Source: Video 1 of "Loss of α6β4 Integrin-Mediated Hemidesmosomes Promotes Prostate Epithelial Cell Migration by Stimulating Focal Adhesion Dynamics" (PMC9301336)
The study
The authors compare human prostate epithelial cell lines, benign RWPE1 and malignant PC3, with versions lacking α6- or β4-integrin, the subunits that form hemidesmosomes (stable anchors to the matrix), and examine cell migration and focal adhesions.

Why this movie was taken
It is one of six movies (S1–S6) used to track single, sparsely seeded cells. The file has no informative caption or label; from the order in which the lines are listed it is probably unmodified parental RWPE1, but this is not certain. Cells were seeded on fibronectin-coated 6-well plates, left to settle for 15 h, then filmed at 37°C and 5% CO2. Single panel, phase contrast, 10x objective, no fluorescent marker, so brightness does not report any particular protein. One image every 2 min for 3 h (91 frames). No clock or scale bar is visible in the frames supplied.

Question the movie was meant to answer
How do individual cells of this line move when sparsely seeded, in terms of speed, direction, distance and shape?

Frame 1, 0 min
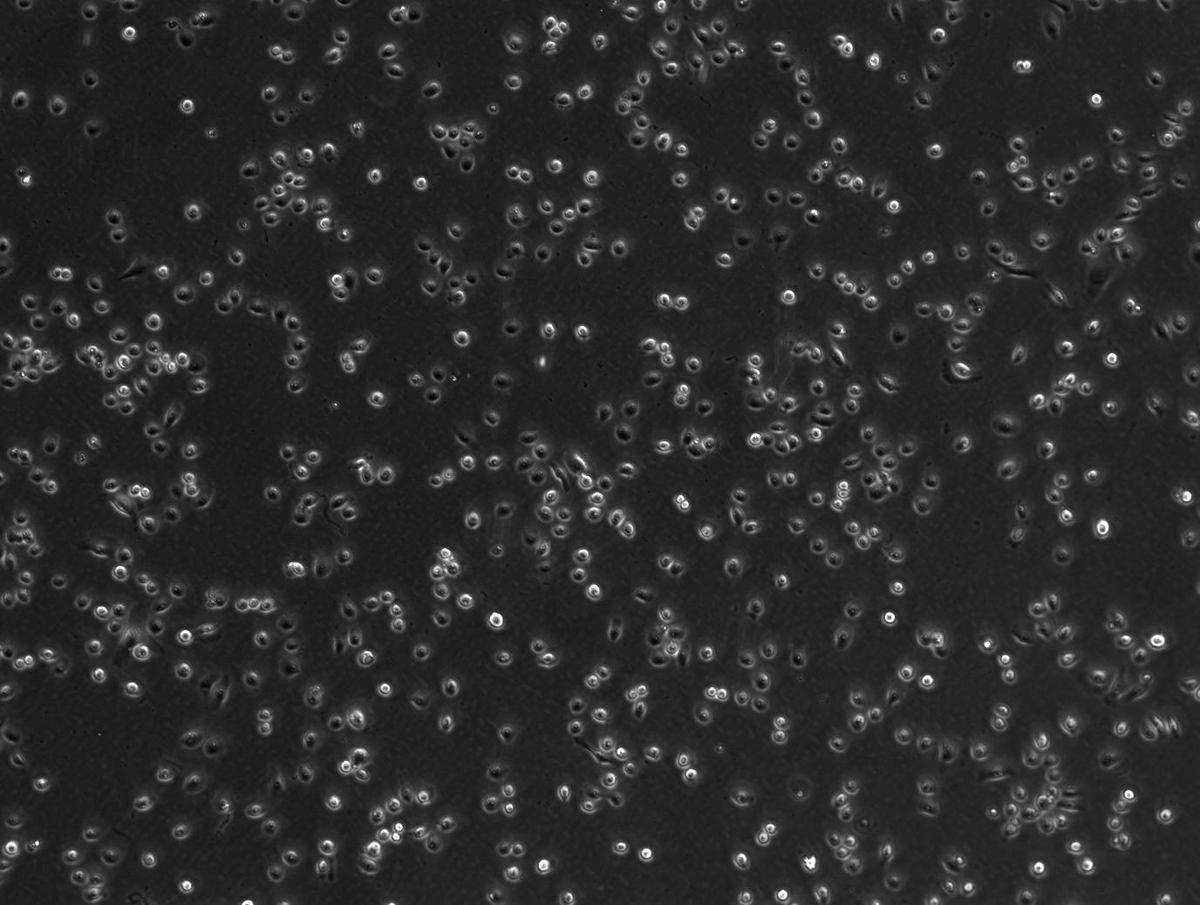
These are human prostate epithelial cells, probably unmodified RWPE1, that have had 15 h to settle on fibronectin. In epithelial cells generally, integrins such as α5β1 grip fibronectin and connect to actin at focal adhesions. A crawling cell pushes out an actin-driven lamellipodium, pulls on new adhesions with myosin and releases its rear. α6β4 instead binds laminin and ties it to keratin filaments in hemidesmosomes. Fibronectin is not its ligand, so any such anchors here would need laminin the cells laid down themselves, which phase contrast cannot show. The film tests how fast and how persistently cells with this adhesion balance move, as a reference for lines lacking α6 or β4.

The population is mostly attached but mixed in spreading. Many cells are compact and oval with bright halos, meaning they are still thick; others are darker and flatter, and a few are stretched into spindles. The brightest round cells are barely spread and could be in mitosis, loosely attached or dying; tight bright pairs may be recent daughters. Many cells sit in pairs, chains or loose clusters, so neighbour contact could influence their paths. Elongation suggests some cells are polarised, but one frame cannot show whether, or which way, they are moving.

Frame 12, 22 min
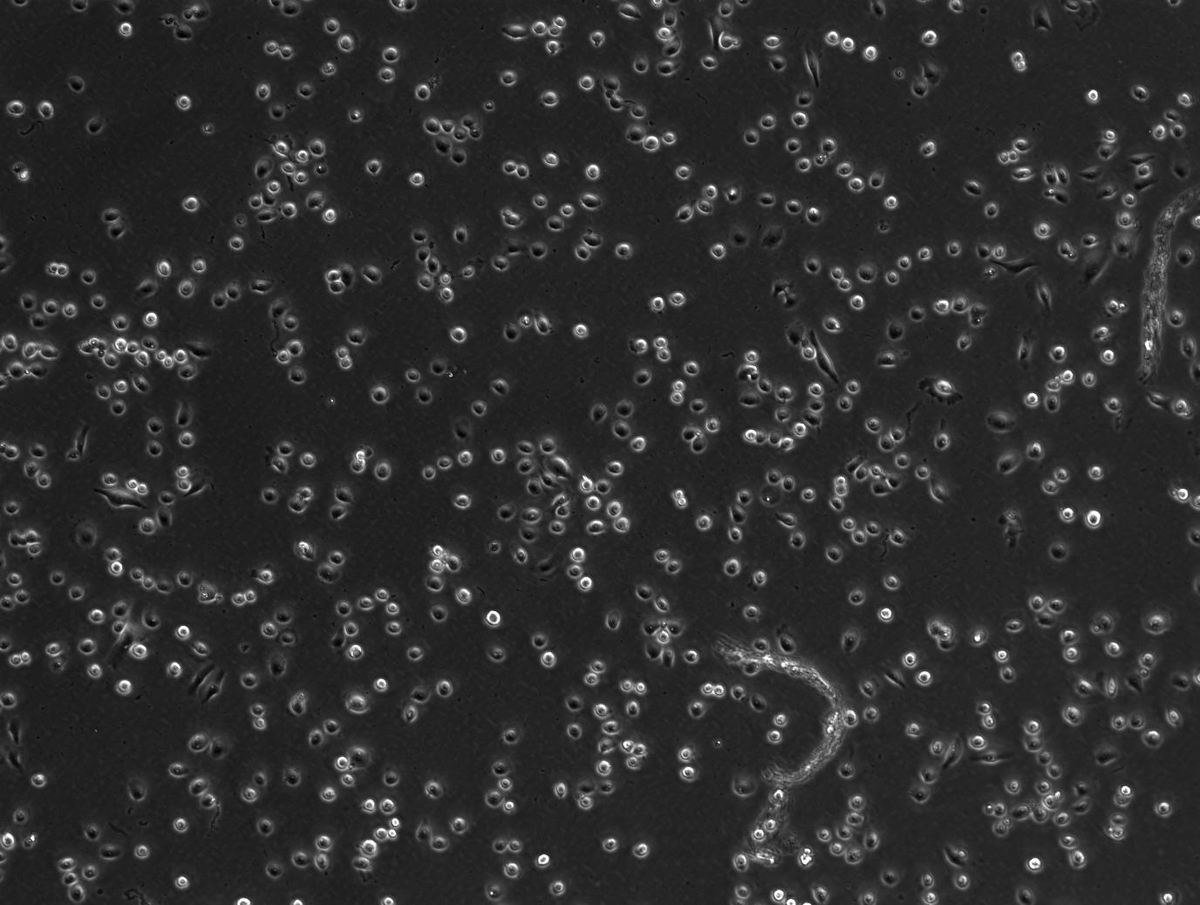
Most cells are already creeping, slowly and unevenly. Once the small shift shared by the whole field, a stage effect, is discounted, a typical cell moves about a third of a body width in 22 min; roughly a third of them exceed half a width and one in ten a full width. Chains and clusters therefore look nearly fixed, although many of their compact members are making slow net headway on their adhesions.

The flat cells reshape most. One in the right-centre of the field moves about one body width with a ragged, thin margin, probably an actin-driven lamella. A dark thread beside it, absent at 20 min and not joined to its body at 22 min, is probably drifting debris rather than part of the cell. A near neighbour stretches from a bright oval into a dark spindle.

A bright round cell in the upper right-centre divides at about 6 min, and its two daughters darken and flatten by about 18 min, so daughters can regain their grip within about 12 min. Lower right, another bright round cell dims and flattens within about 8 min without dividing, consistent with respreading. Other bright cells stay round. The long fibrous bands drift too fast to be crawling cells.

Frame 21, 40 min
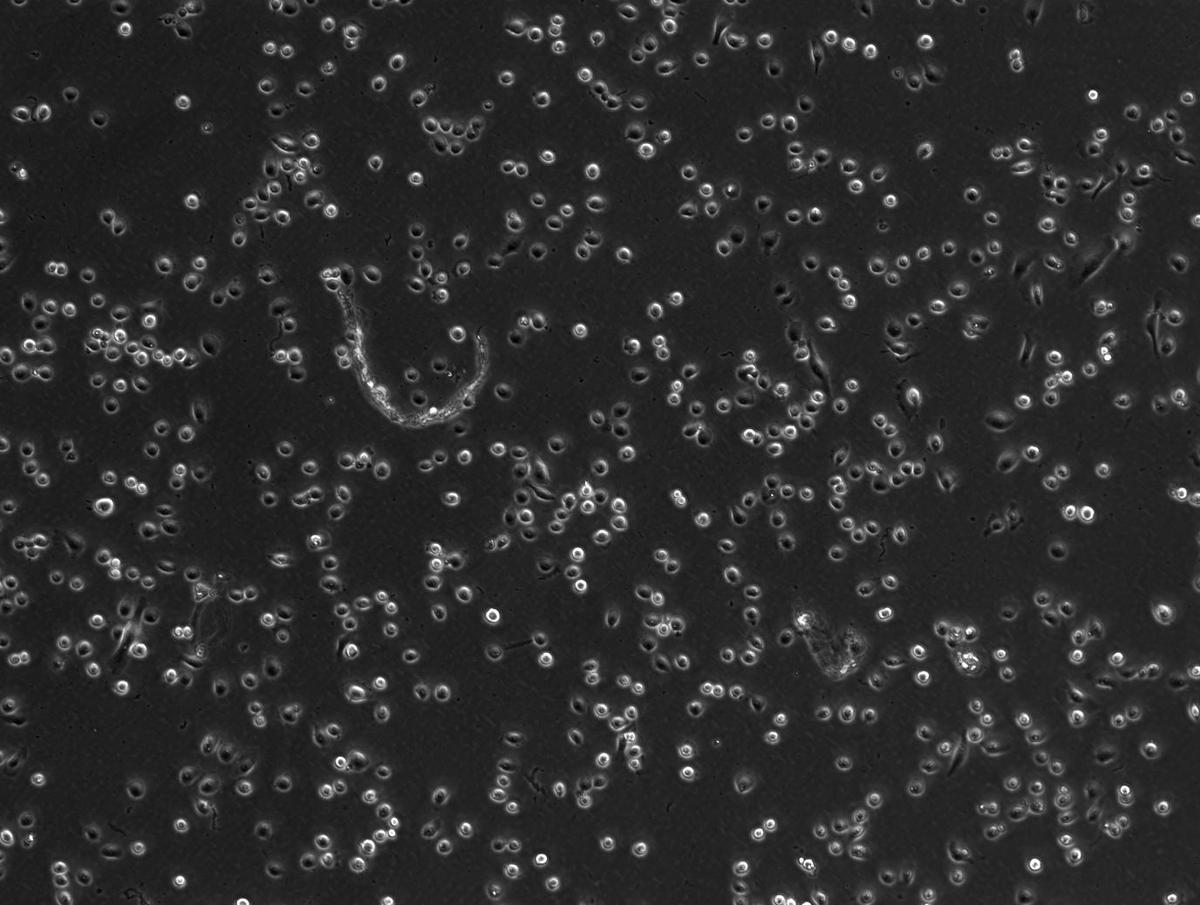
Cells keep creeping while holding firmly enough to resist flow. A typical cell again moves about a third of a body width in 18 min. A floating fibrous band crosses the central cells by 32 min, then comes almost to rest, yet the cells it passes are not swept along. A bright round cell near the centre also stays put, so looking rounded does not by itself mean being loose.

The ragged cell right of centre crawls about two body widths toward the left, with its thin dark lamella kept on the leading side and no comparable margin behind. Protrusion gripping at the front while the rear lets go would produce this. The thread seen beside it at 22 min drifts off within 2 min and lodges against a neighbouring cell, so it was debris.

On the left, a broad flat spindle draws in between about 34 and 40 min into a large bright round cell, leaving dark ragged remnants at one side. This fits rounding at mitotic entry, when cells in other work dismantle their focal adhesions (PMC9106588), although simple retraction is possible. Mitosis is certainly under way nearby: a bright round cell just below it splits in two at about 36 min, and another on the right at about 28 min.

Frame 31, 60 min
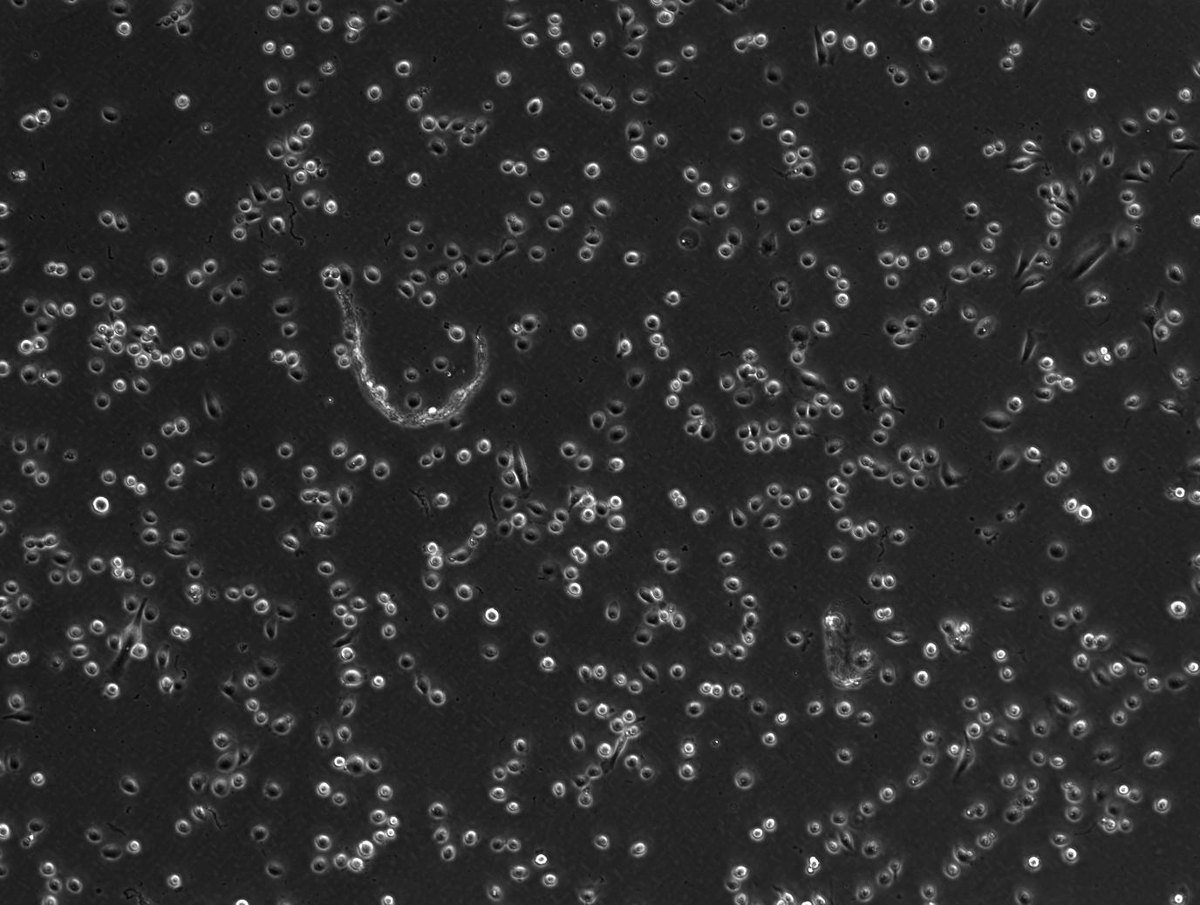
The flat cells keep turning over protrusion and contraction while the compact cells around them go on creeping, a typical one by a third of a body width in 20 min. The ragged cell right of centre travels nearly two body widths farther left in small steps, most of it in the first 10 min, then extends a dark, ragged margin on that side. Protrusion and rear release are recurring in the same direction as in the previous interval, so its polarity has lasted about 40 min. Not far away, a spindle shortens into a broader body, probably as actomyosin pulls in its weakly held ends. The ragged cell farther right only reshapes.

A granular clump sweeps past a bright pair and out of the field, far faster than any cell crawls, so medium flow is carrying it. The pair stays put.

The large round cell on the left remains rounded after 20 min without dividing, which allows mitosis but does not establish it. Elsewhere two bright round cells do divide, one right of and below the centre at about 42 min and one just below the centre near 60 min, so part of the rounded population is mitotic rather than poorly attached.

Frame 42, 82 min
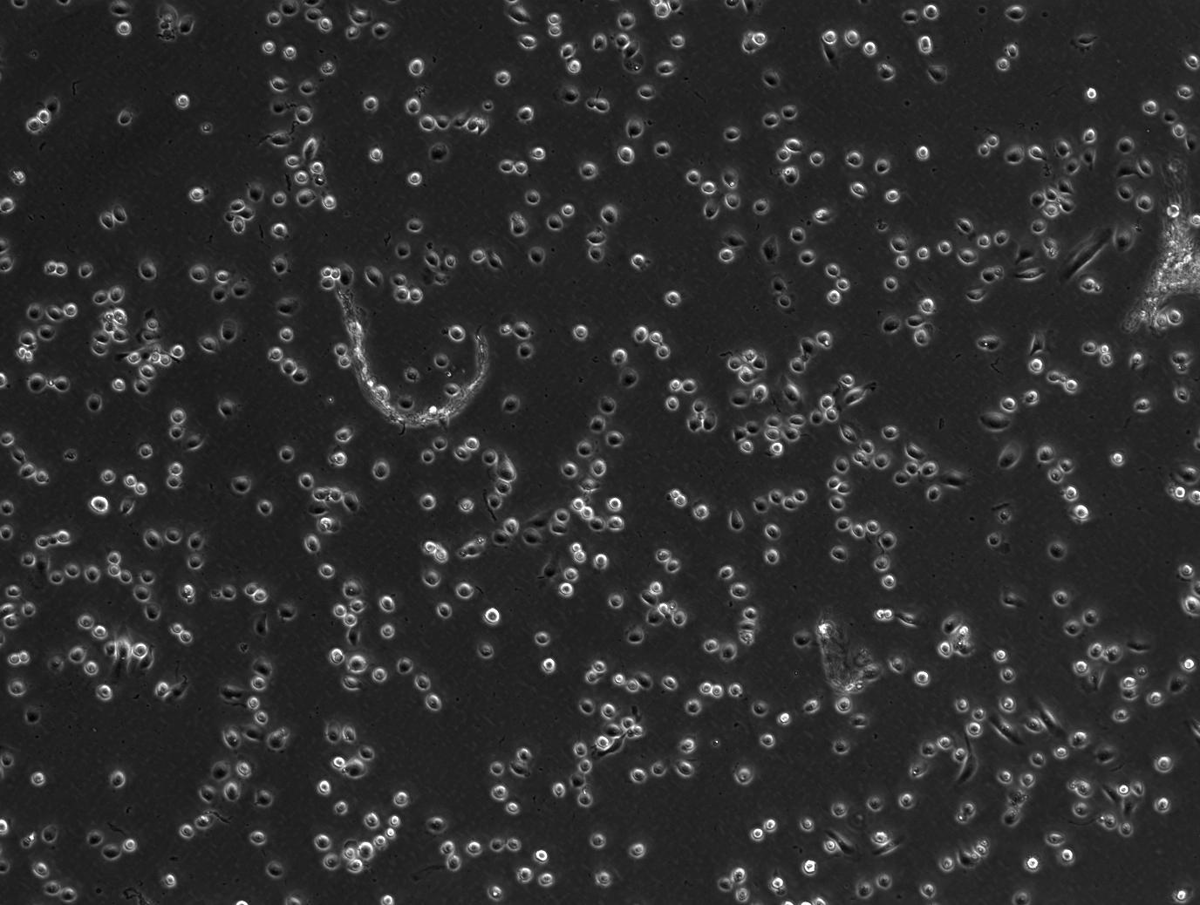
Compact cells travel as well as flat ones, so a rounded outline does not mean a locked adhesion. Right of centre, two small oval neighbours that were touching at 60 min draw steadily apart, each by about a body width, the lower one identifiable by a bright internal granule. The gradual, opposite travel points to crawling rather than flow. They had met by about 26 min from opposite sides and overlapped, and each has kept its earlier direction, so they appear to have slid past one another rather than turned away on contact.

The ragged cell goes on toward the left by about two body widths, brushing past a small round cell at about 72 to 76 min and ending stretched obliquely at the edge of a cluster. Followed from 22 min, it has covered between five and six body widths in an hour without reversing, the behaviour expected of a stable front and rear. The ragged cell farther right again reshapes without travelling. At lower left, a broad spindle shortens by about 72 min, consistent with actomyosin contraction as its ends release, while some flat cells at lower right lengthen.

The large round cell on the left is still undivided, but a bright round cell near the top right edge of the field pinches in two at about 82 min. A fibrous clump arriving at the right edge hides the cells there.

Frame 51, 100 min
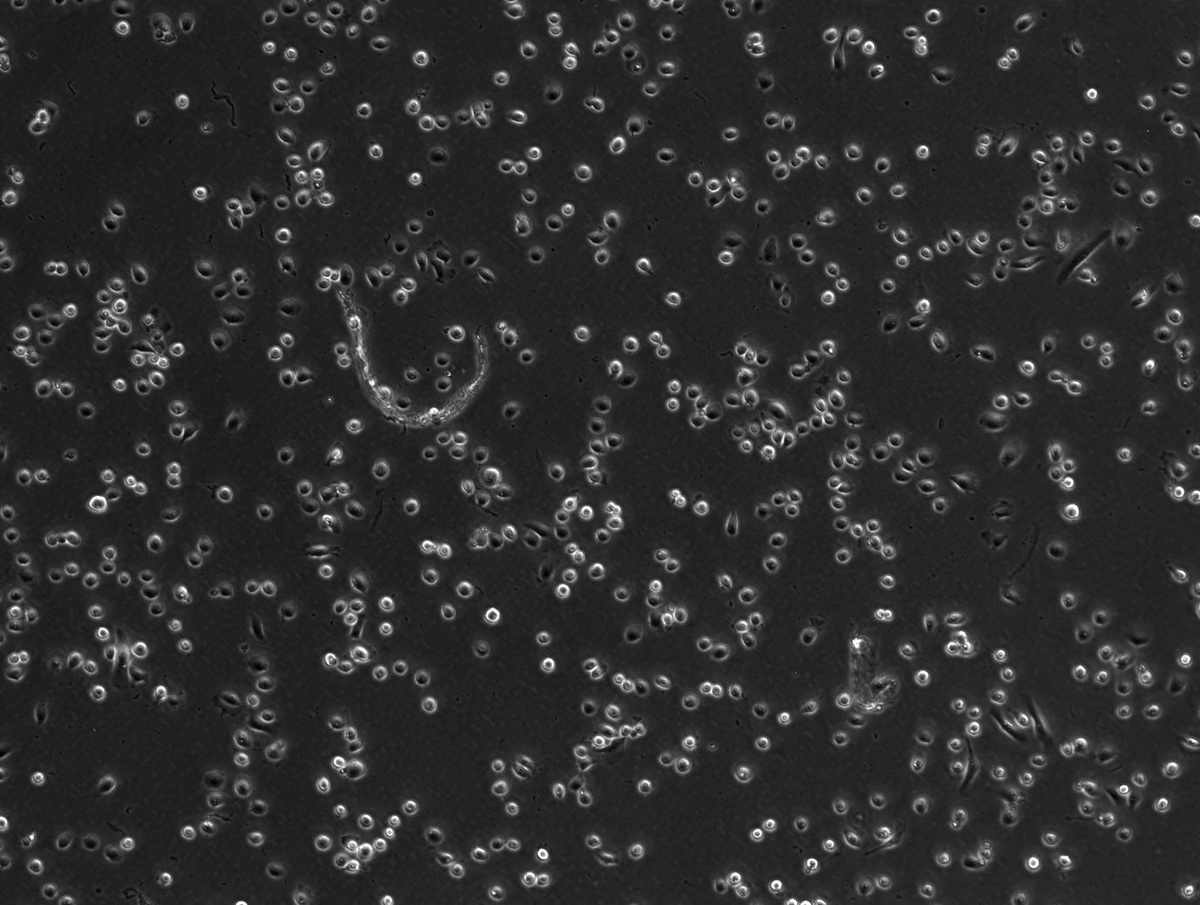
Spread cells keep switching between extension and contraction, and the switch can be quick. Just below the curved band, neighbouring flat cells splay into a fan of spindles by 88 min and hold it through 96 min; by 98 min a large bright round cell occupies that spot. Actomyosin probably pulled one of them in as its adhesions let go, much like the rounding on the left at 40 min, although crowding leaves the identity uncertain. Nearer the centre, a teardrop-shaped cell narrows gradually with little travel, so polarised shape does not guarantee migration. Beside the band's upper end, a group of flat cells acquires ragged margins, suggesting active protrusion.

The clump crosses nearly the whole field in about 12 min, carried by flow, yet the cells in its path are not swept away, so even compact cells are gripping firmly.

A bright round cell in the central cluster becomes oval at 86 min, pinches at 88 min and is two touching daughters by 90 min, so cytokinesis takes only a few minutes. The round cell on the left remains undivided an hour after rounding, which would be a long but possible mitosis.

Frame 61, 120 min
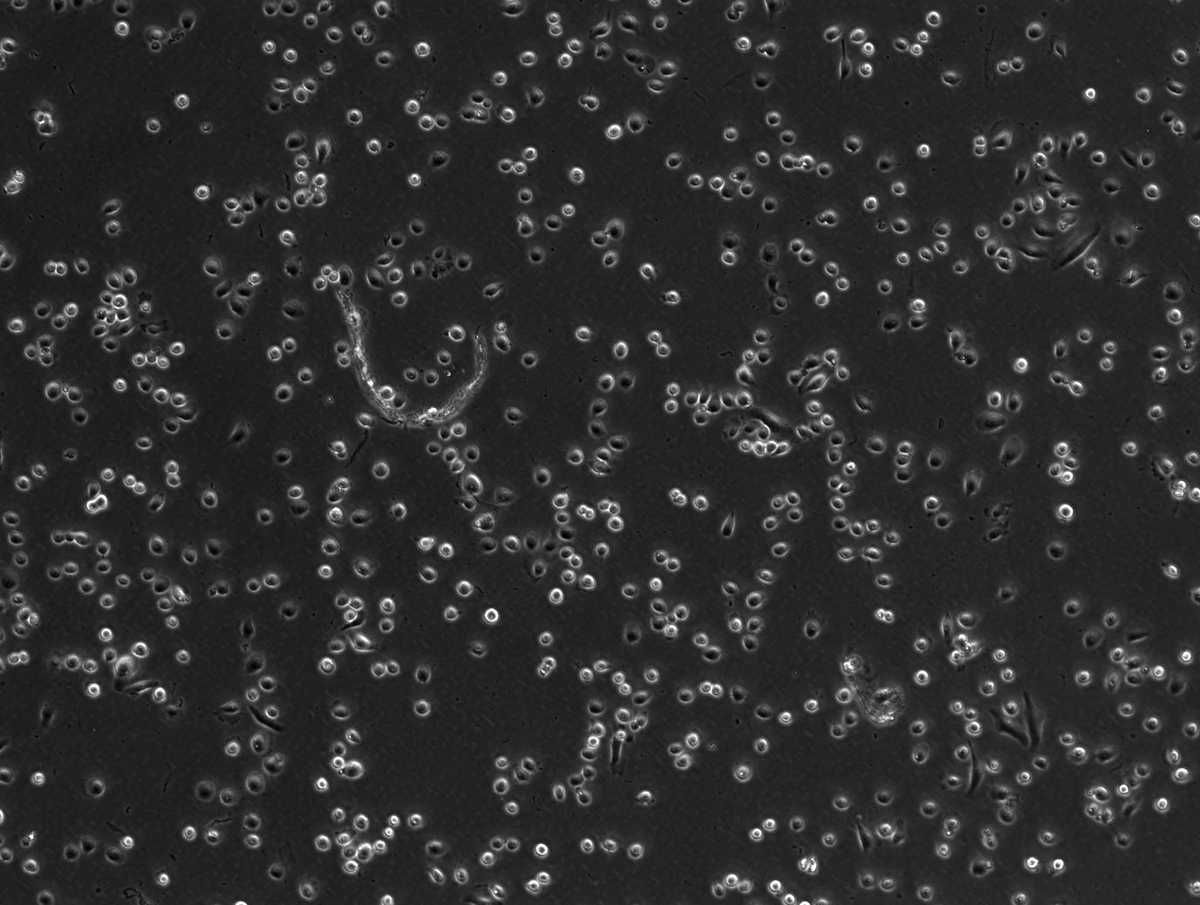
The large round cell on the left divides. It is still single at 116 min, elongates at 118 min, is furrowed into two lobes at 120 min, as expected of cytokinesis. About 80 min of rounding followed by cleavage shows that its earlier loss of spreading was mitotic. It is not alone: one bright round cell below the centre cleaves at about 114 to 118 min, and another in the central cluster at about 118 to 120 min, so this is a growing population.

Elsewhere, cells spread within clusters. In the cluster right of centre, a long dark spindle emerges among compact neighbours by 110 min and persists, while an adjacent cell lengthens. Cells in the upper-right group flatten and stretch into arcs, and another spindle forms low in the centre. Actin-driven protrusion, with new grips on matrix or neighbours, probably drives this. The paired spindles at lower right keep their ends splayed, suggesting that sustained tension is holding their shape. Compact cells keep creeping meanwhile, typically by a third of a body width in 20 min, and about one in three by more than half a width.

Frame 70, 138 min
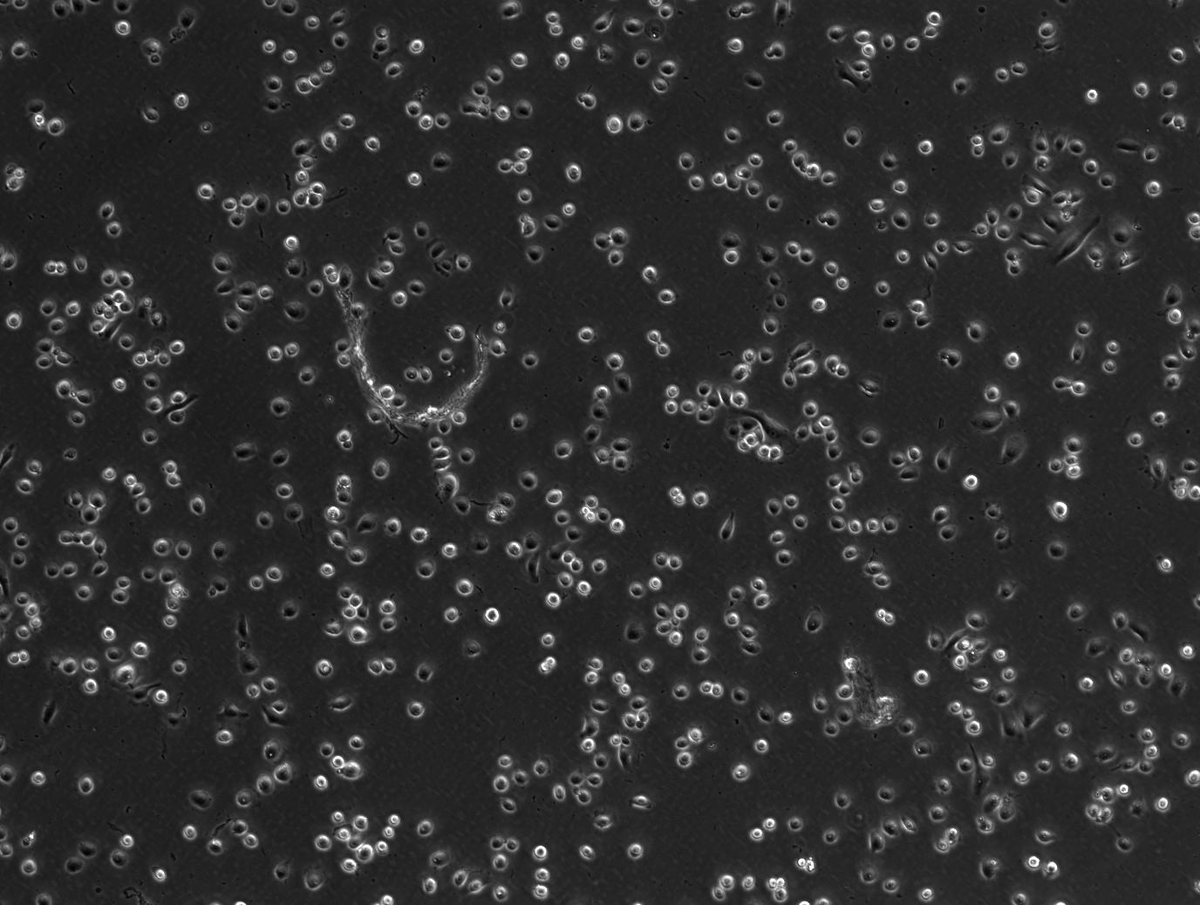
Individual cells are switching shape repeatedly while displacement accumulates slowly, typically by a third of a body width in 18 min. Low on the left-centre, a compact cell in a vertical chain opens into a flat, pointed lens between 126 and 128 min and keeps that shape through 138 min. Its neighbours stay compact, so the trigger is probably local, such as new actin-driven protrusions gripping at two opposite ends. Nearer the centre, another dark spindle appears by 124 min and also lasts. The reverse happens in the cluster between them, where splayed cells shorten and thicken gradually, as expected if actomyosin contraction outpaces adhesion at their ends.

At lower right, the paired spindles draw in their ends from about 126 min, and the right-hand one spreads a broad, thin sheet upward, probably a new lamella. Contraction of the old axis and protrusion along a new side thus occur together. The long spindle in the right-of-centre cluster remains, so shape lifetime differs between cells.

On the left, the two lobes separate into round daughters by 124 min, which dim, spread and darken while still touching by 138 min. They regain their grip within about 15 min of cleavage, confirming the mitosis.

